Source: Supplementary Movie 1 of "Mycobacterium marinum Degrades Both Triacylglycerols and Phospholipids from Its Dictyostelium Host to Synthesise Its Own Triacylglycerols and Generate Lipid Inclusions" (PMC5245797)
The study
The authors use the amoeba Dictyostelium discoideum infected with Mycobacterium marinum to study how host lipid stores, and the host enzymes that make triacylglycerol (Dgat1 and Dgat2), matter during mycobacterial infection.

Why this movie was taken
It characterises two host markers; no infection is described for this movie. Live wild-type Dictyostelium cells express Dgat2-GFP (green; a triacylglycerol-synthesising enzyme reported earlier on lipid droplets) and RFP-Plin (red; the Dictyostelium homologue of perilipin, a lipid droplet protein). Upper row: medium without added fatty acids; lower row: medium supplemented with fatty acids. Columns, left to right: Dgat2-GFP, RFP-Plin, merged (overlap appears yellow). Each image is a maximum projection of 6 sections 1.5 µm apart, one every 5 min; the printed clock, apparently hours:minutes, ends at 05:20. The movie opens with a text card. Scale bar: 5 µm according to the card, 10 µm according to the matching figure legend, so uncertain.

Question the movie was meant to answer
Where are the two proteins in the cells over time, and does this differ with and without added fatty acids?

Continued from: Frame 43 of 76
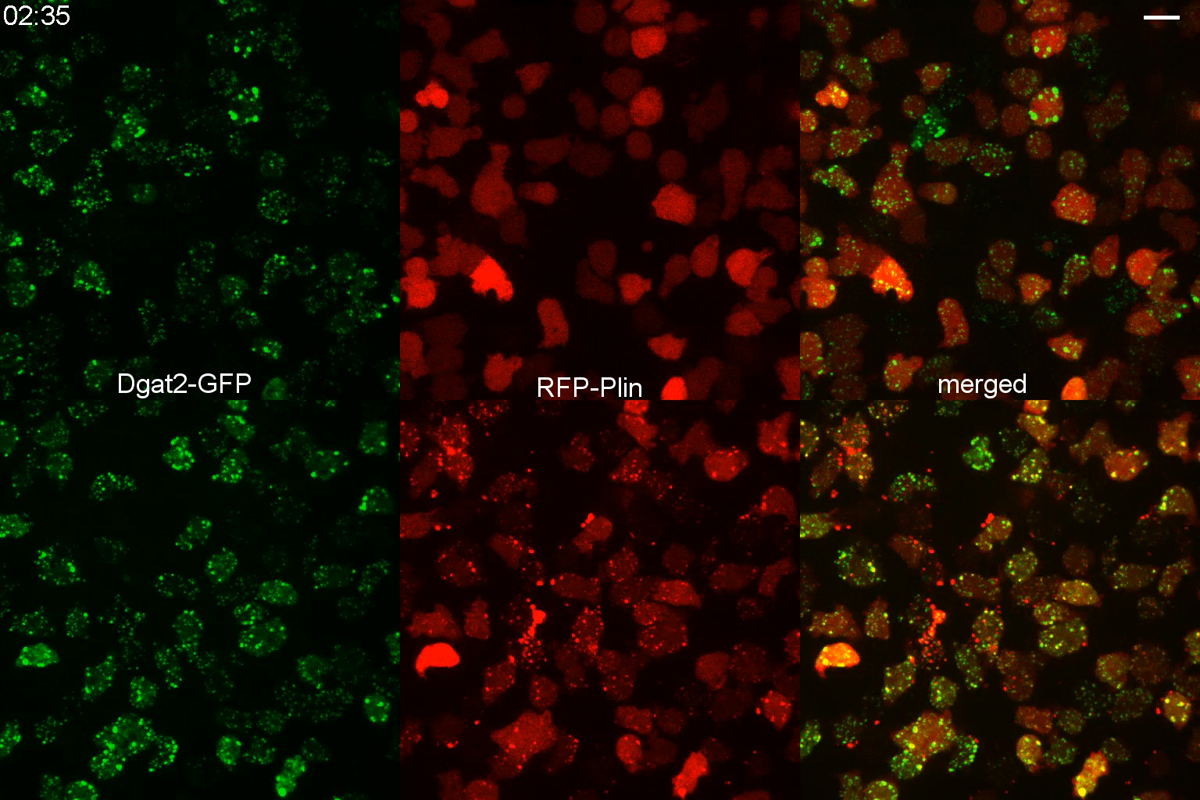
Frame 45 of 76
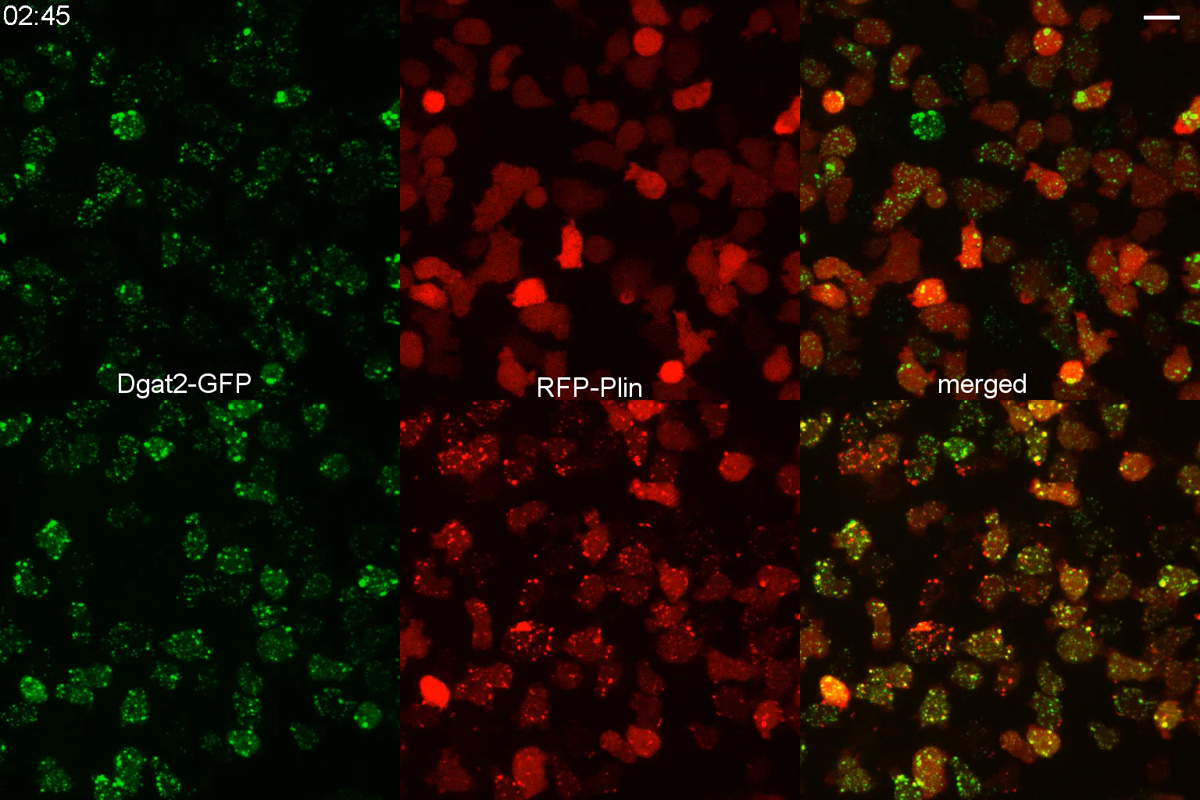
Fed amoebae keep their Plin-positive bodies rather than forming them only briefly, consistent with gradual droplet storage. Over these 10 min, speckled cells remain common, including some with a clear cytosolic pool, and a group near the top of the fed culture carries coarse spots at all three time points. Unfed cells still keep Plin smooth.

The lower lipid-like clump now looks more closely tied to a cell. Its irregular core and trailing spots at 02:35 become, by 02:40, a compact core beside spots filling a cell-sized area, and that arrangement persists at 02:45. I had treated this clump mainly as loose material bunched by passing cells; an amoeba holding or engulfing it, or one packed with droplets, now fits at least as well. Weak diffuse Plin leaves the cell's boundary unclear.

More than half of the fed Dgat2-GFP spots coincide with Plin, and most fine Plin spots carry Dgat2. About half of the coarsest Plin bodies, including this core, lack it. These may therefore differ from Dgat2-bearing droplets, perhaps as ingested lipid.

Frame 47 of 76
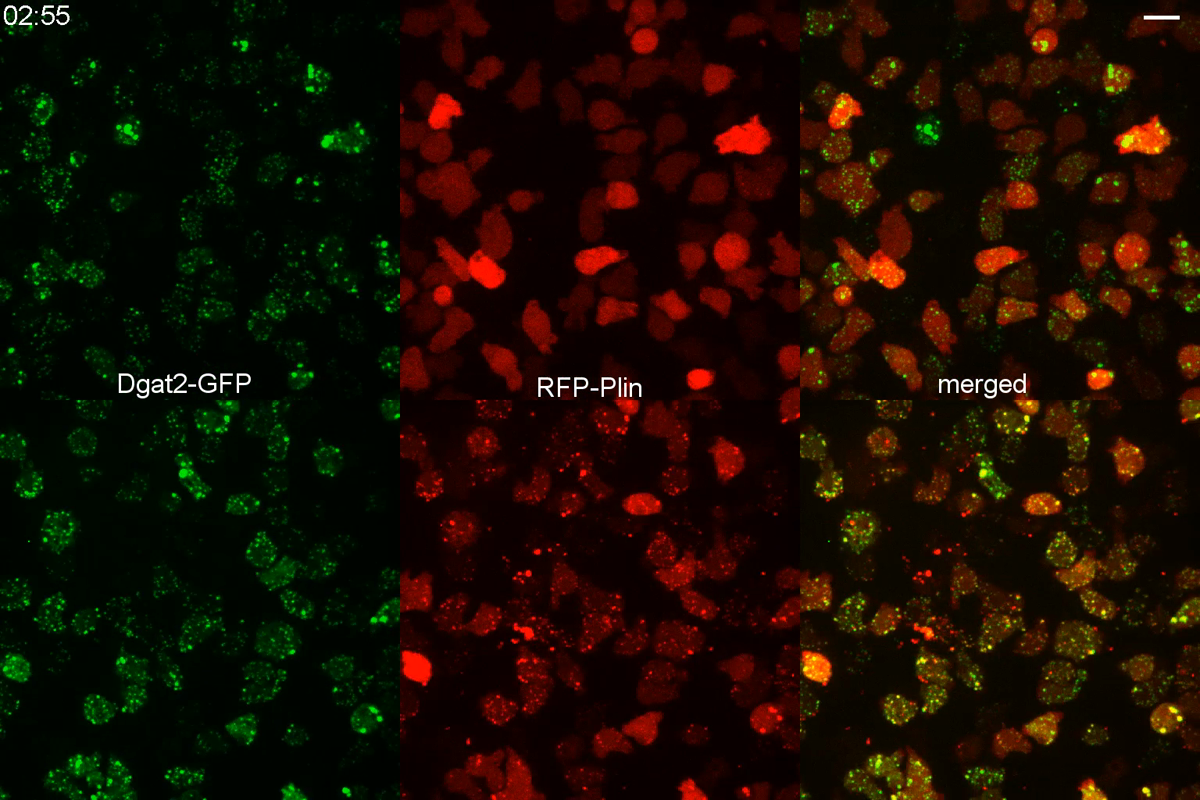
Fed amoebae continue to hold Plin on fine internal spots, and nearly six in ten of their Dgat2-GFP spots now carry Plin, in cells across the culture. In several fed cells the two signals form similar peripheral speckles, more consistent with shared droplets than scattered chance overlap. Unfed cells keep many Dgat2 spots within a largely smooth Plin pool, so feeding still makes the difference mainly in Plin.

Two kinds of Plin-channel body are becoming easier to separate. Some rounded fed cells hold coarse spots near the cell centre that lack Dgat2, while finer mixed spots lie around them. The coarse ones are probably engulfed lipid in endosomes, though droplets without the enzyme remain possible.

The lower clump loses its cell-sized arrangement by 02:50, and by 02:55 it is an irregular core with spots trailing between cells. This weakens my last note's suggestion of a droplet-packed amoeba and again favours loose material that neighbouring cells pull about.

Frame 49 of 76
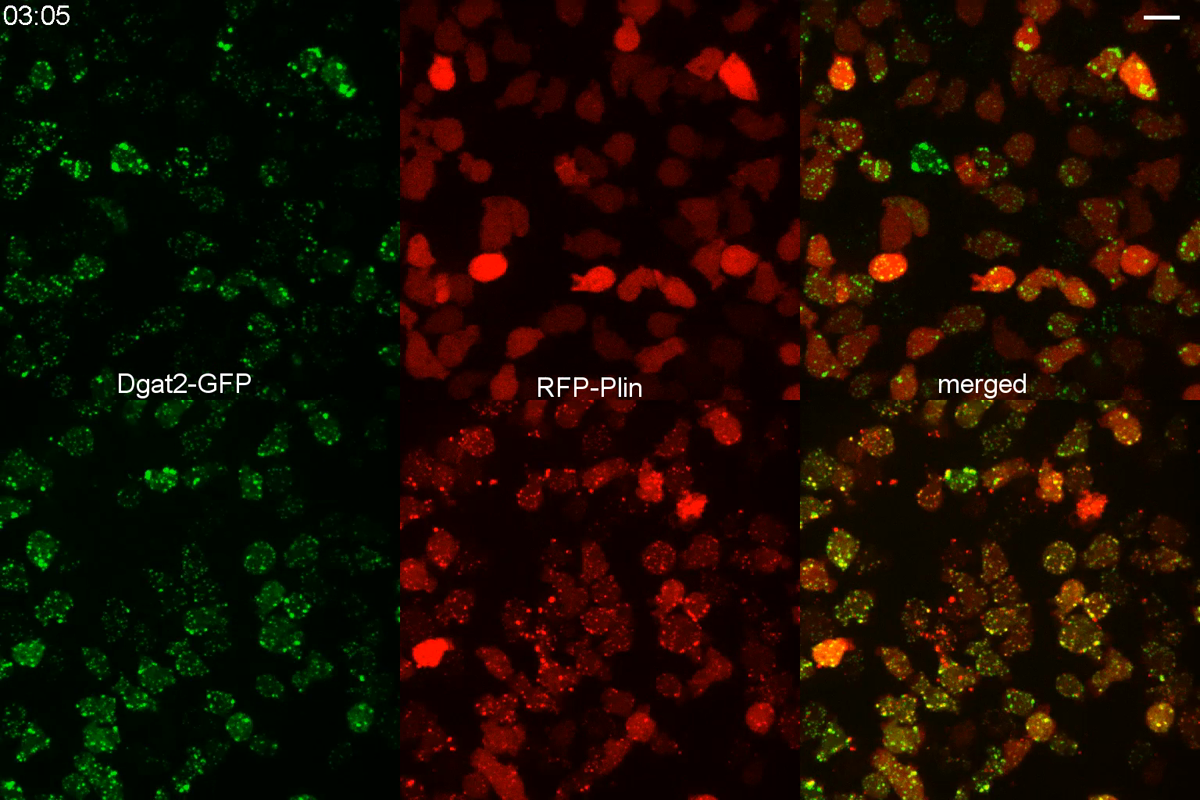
Fed amoebae keep Plin and Dgat2 together on fine spots, which makes a shared droplet surface more likely than stacking in the projection. Rounded cells across the fed culture show matching speckles at each of these time points, and many spots near their edges carry both proteins. Unfed cells still show Dgat2 spots over smooth Plin. The enzyme's spots therefore do not by themselves draw in Plin; the spots in fed cells have probably gained stored lipid that Plin can bind. Diffuse Plin persists in many fed cells, so the droplet surface has not taken up the whole pool.

The sharing remains incomplete. One rounded fed cell again has coarse Plin-channel spots lacking Dgat2 among finer mixed ones.

The lower clump narrows by 03:00 and scatters over and between cells by 03:05, again as if cells were pulling it about. Higher in the fed culture, a ragged Plin-bright body with little Dgat2 appears by 03:05; it could be an arriving amoeba or another aggregate.

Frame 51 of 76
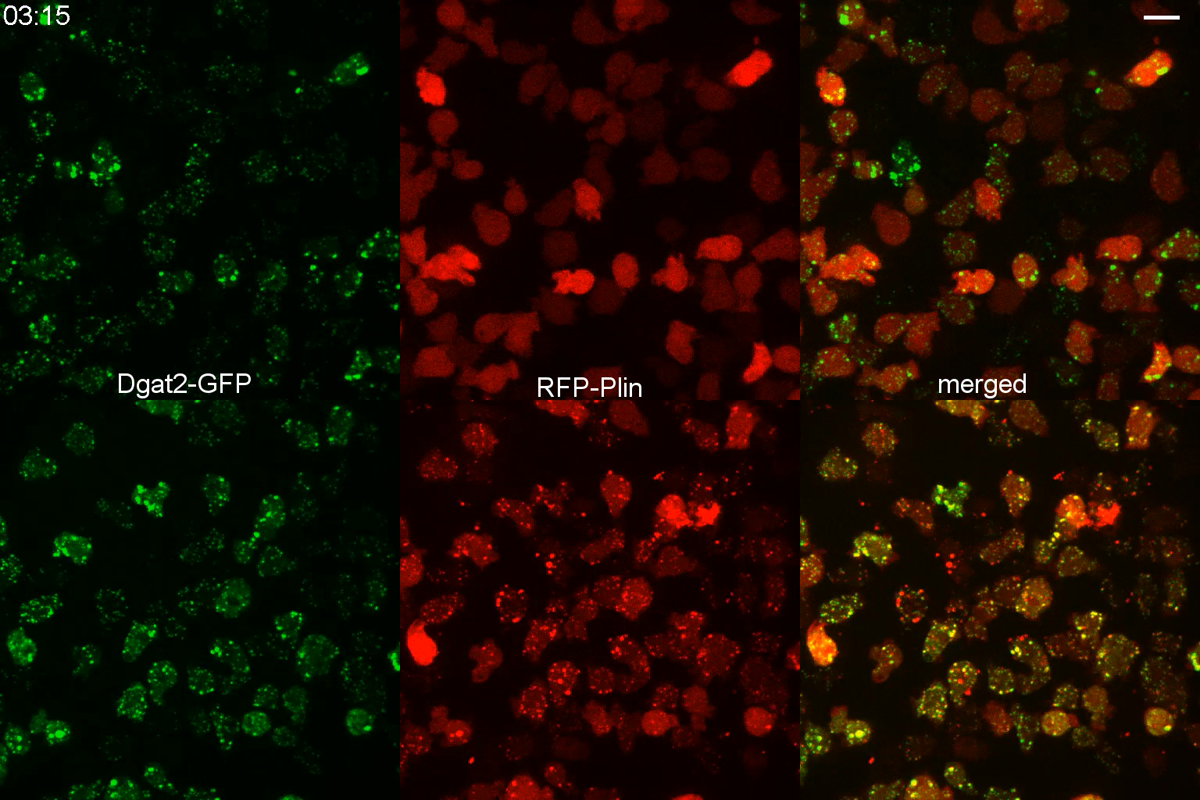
Fed amoebae keep adding Plin at their Dgat2 sites while they crawl and change shape: about two thirds of fed Dgat2 spots carry Plin at the start of this interval and about three quarters at the end. Many fed cells carry mixed spots at all three time points, and unfed cells still have Dgat2 spots in smooth Plin. Some mixed spots look coarser by 03:15. Clustering or merging in the projection could contribute to that, but Plin at Dgat2 spots also brightens across the culture, which favours droplet growth.

The lower clump has largely dispersed. At 03:10 and 03:15 one fed cell, probably the same one, has coarse Plin-channel spots around its margin, mostly without Dgat2, beside finer Dgat2 spots. It has probably picked up pieces of the clump, on its surface or in endosomes.

The ragged Plin-bright body is pressed against a bright cell by 03:10 and is still beside it, notched, at 03:15. It still has little Dgat2, so whether it is an amoeba or an aggregate remains open.

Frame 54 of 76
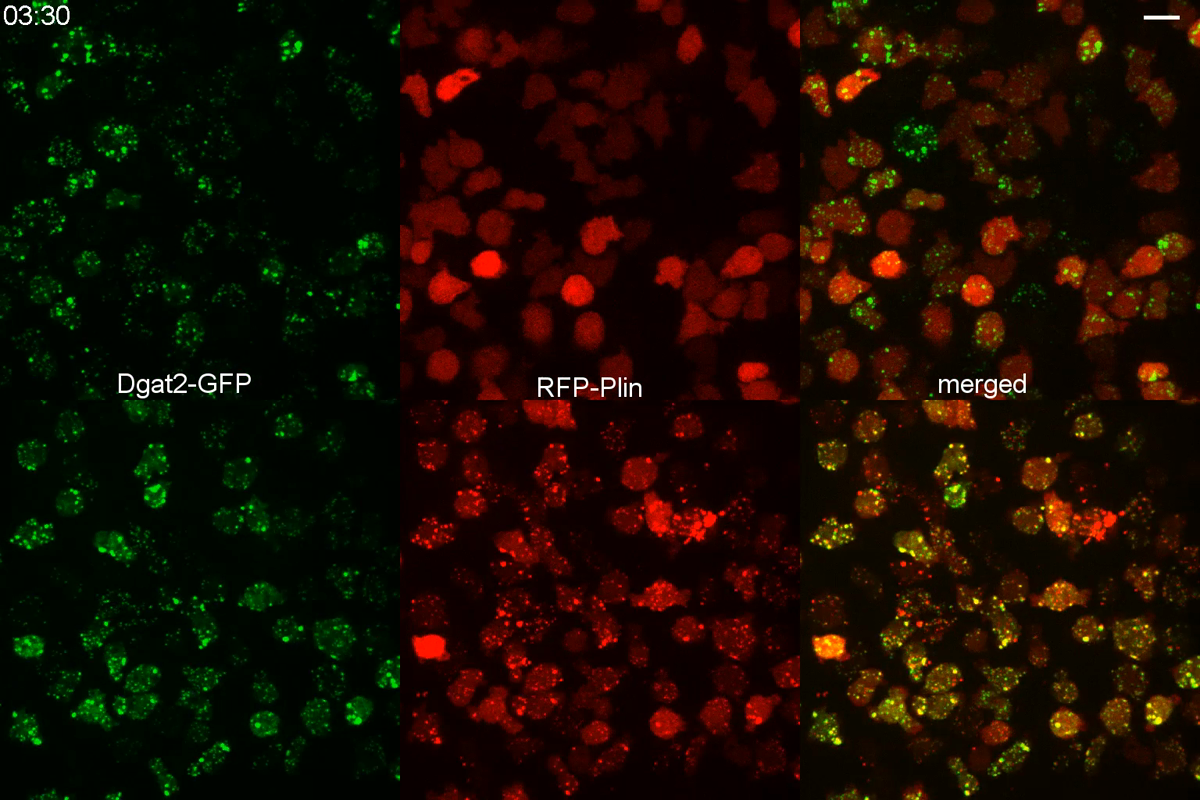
Fed amoebae now give better evidence that their Plin-positive spots belong to the cells. What is probably one cell in the middle of the fed culture goes from triangular at 03:20 to flattened and lobed at 03:30, keeping many Plin spots within its changing outline, several of them shared with Dgat2-GFP. Lipid droplets that retain both the enzyme and the coat fit this best. Many fed cells still have diffuse Plin between their spots, so free and droplet-bound pools coexist; unfed cells keep Plin smooth around their Dgat2 spots.

The ragged Plin-bright body now looks more like an aggregate than an amoeba. It loosens at 03:20, narrows to a bar at 03:25 and opens into a knot of granules by 03:30, with little Dgat2 and no smooth outline. Neighbouring cells are probably pulling it about.

Coarse spots without Dgat2 ring a nearby cell until 03:20, but lie scattered among cells by 03:30. This weakens my inference of uptake there: they may only have been stuck to its surface.

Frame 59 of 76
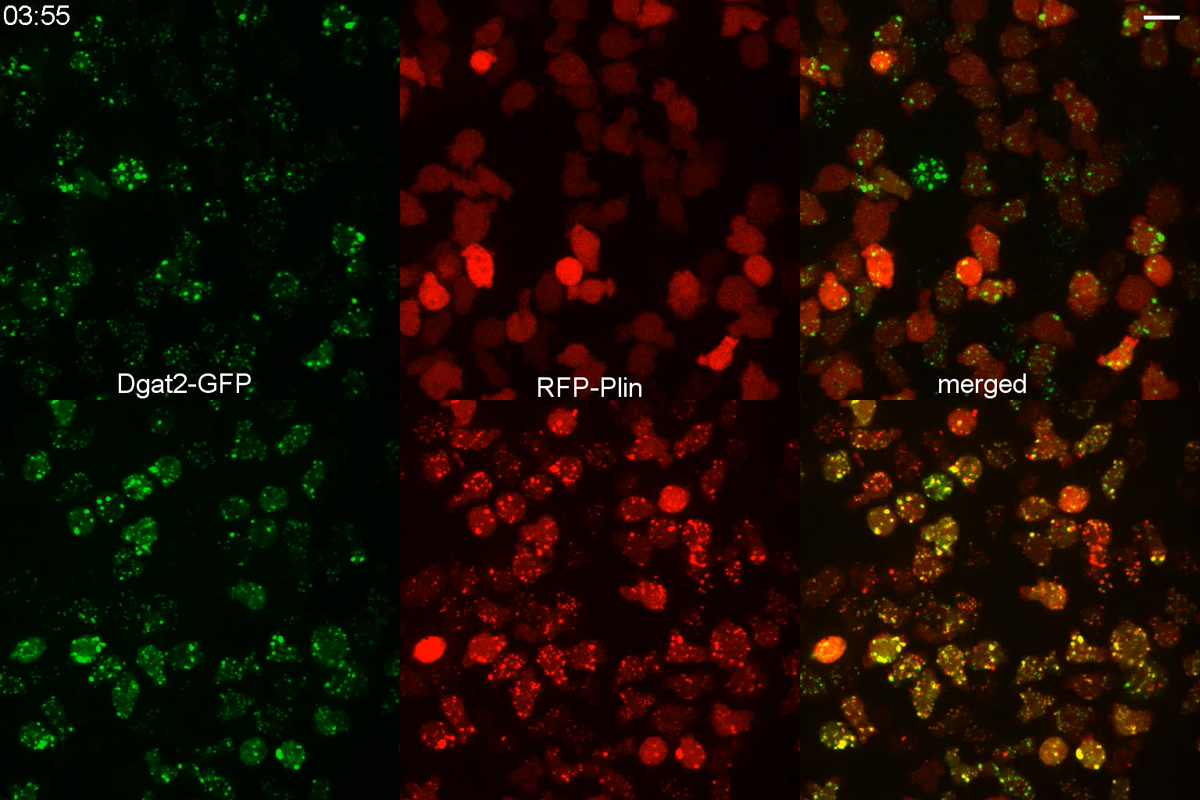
Fed amoebae keep their stores and still add to them slowly: many cells carry fine spots bearing both Plin and Dgat2, and Plin at Dgat2 spots becomes about a tenth brighter over these 25 min. Diffuse Plin remains between the spots, so droplet surface is probably still too limited to bind the whole pool.

The ragged Plin-bright body separates from its smooth, bright neighbour, an amoeba that rounds up with mostly cytosolic Plin. The knot loosens at 03:35, bunches at 03:40, stretches by 03:45, and by 03:50–03:55 is a roughly cell-sized group of discrete coarse spots with little Dgat2. This weakens my preference for a loose aggregate: a dim amoeba carrying ingested or surface-bound lipid, or droplets without the enzyme, now fits about as well.

Unfed cells keep Plin smooth. One with almost no RFP-Plin retains coarse Dgat2-GFP spots throughout, even as they bunch and spread again. Detectable tagged Plin is therefore not needed to maintain Dgat2 clusters, although untagged Plin may be present.

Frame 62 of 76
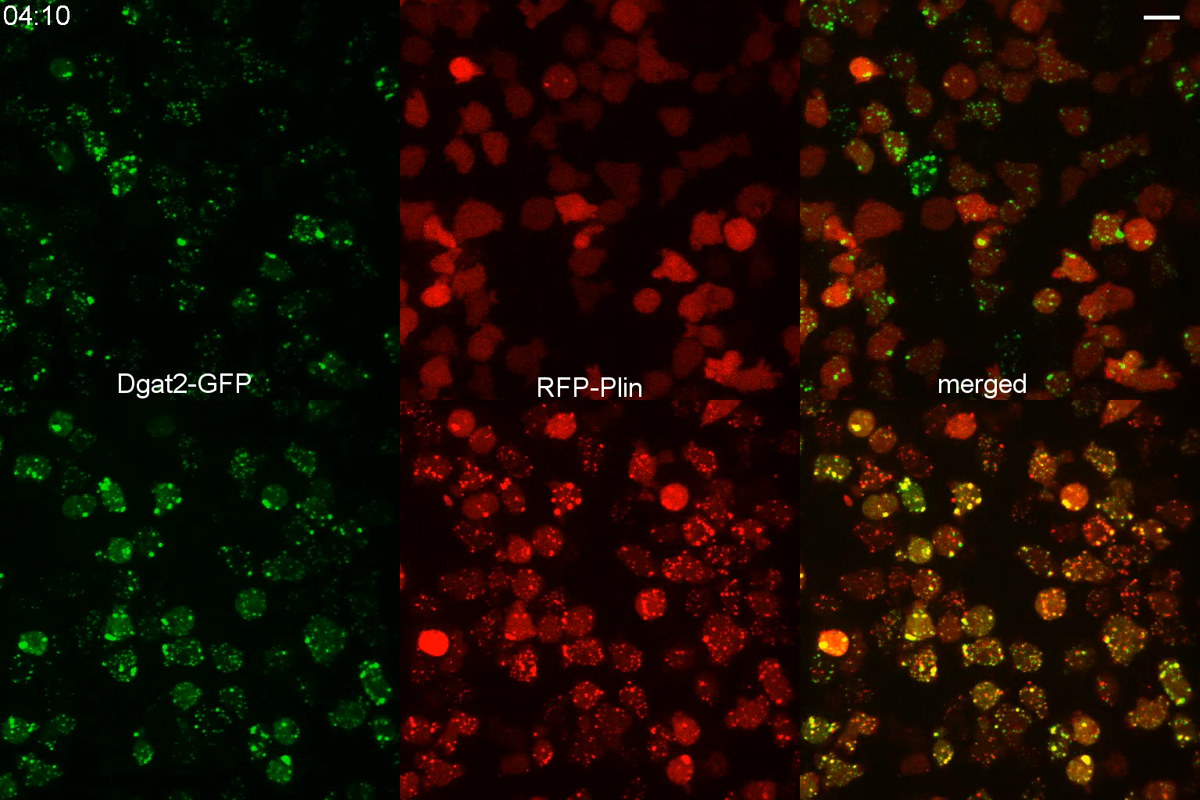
Fed amoebae keep enzyme and coat together on droplet-like bodies, and some of these are now coarse as well as fine. From 04:00 to 04:10, what is probably one fed cell stays almost in place with large Plin spots around its margin, many of which coincide with Dgat2-GFP. Such spots are probably enlarged or clustered droplets, so coarse size alone does not mark ingested lipid, as I earlier tended to assume; missing Dgat2 is the more useful sign.

The Dgat2-poor group of coarse spots splits into two clusters by 04:00. By 04:05 a rounded, speckled amoeba with some diffuse Plin lies there beside loose spots, and by 04:10 the spots spread across neighbouring cells. Cells are probably carrying or pulling this material apart, but ownership remains unclear.

The bright rounded fed amoeba nearby hardly moves and keeps mostly diffuse Plin; high expression may mask droplets, or the cell may be less healthy. Unfed cells keep crawling with predominantly smooth Plin.

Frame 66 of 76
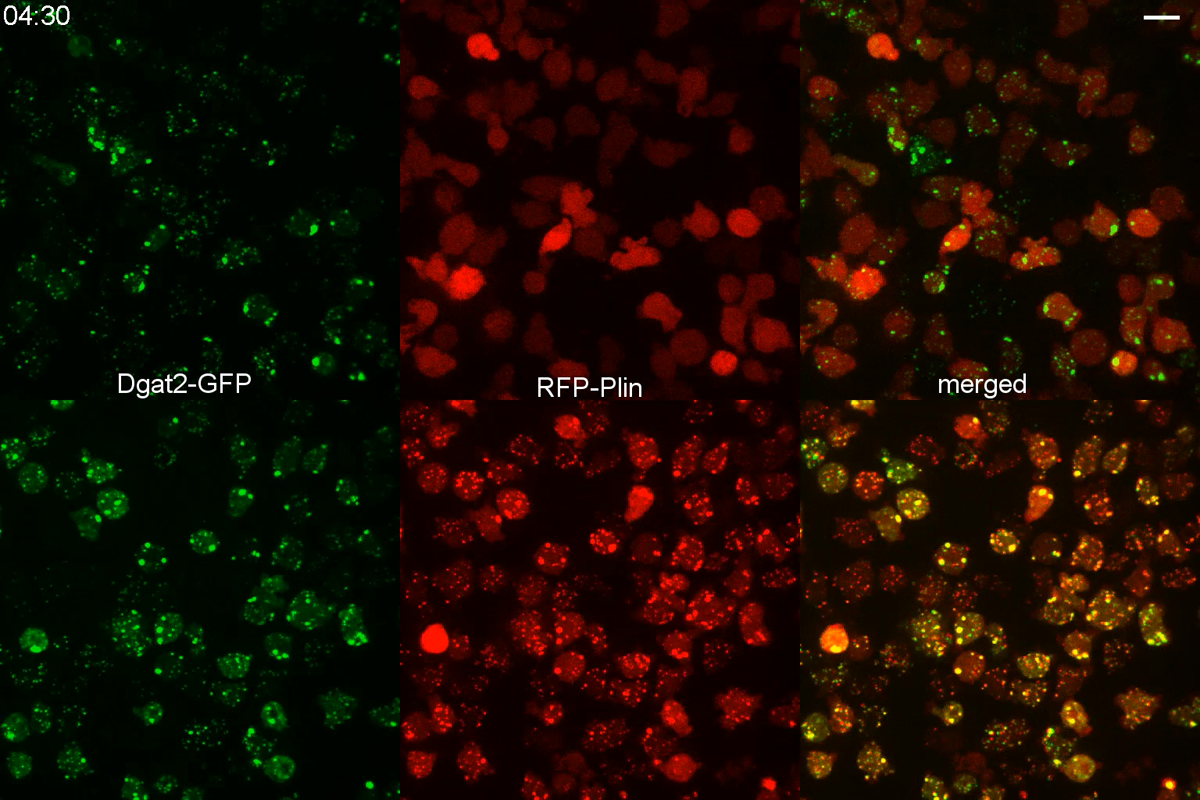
Fed amoebae keep their Plin-coated bodies, and most of these now sit inside recognisable cell outlines, with less loose material between cells than before. Many fed cells hold several discrete, fairly coarse spots. One large fed cell carries Plin and Dgat2-GFP together around its margin at 04:20 and 04:25, consistent with droplets kept at the periphery, probably where the nucleus and vacuoles leave room.

What is probably one rounded fed cell has many Plin spots but hardly any Dgat2-GFP from 04:20 to 04:30, beside neighbours rich in the enzyme. Weak expression of the GFP construct, with untagged Dgat enzymes making the fat, would explain this. I therefore overstated missing Dgat2 as a sign of ingested lipid; it is informative only in cells that clearly express the construct.

The bright rounded fed amoeba becomes angular and then teardrop-shaped by 04:30, which makes poor health less likely. Unfed cells keep extending lobes with smooth Plin around their Dgat2 spots, so the contrast with feeding holds.

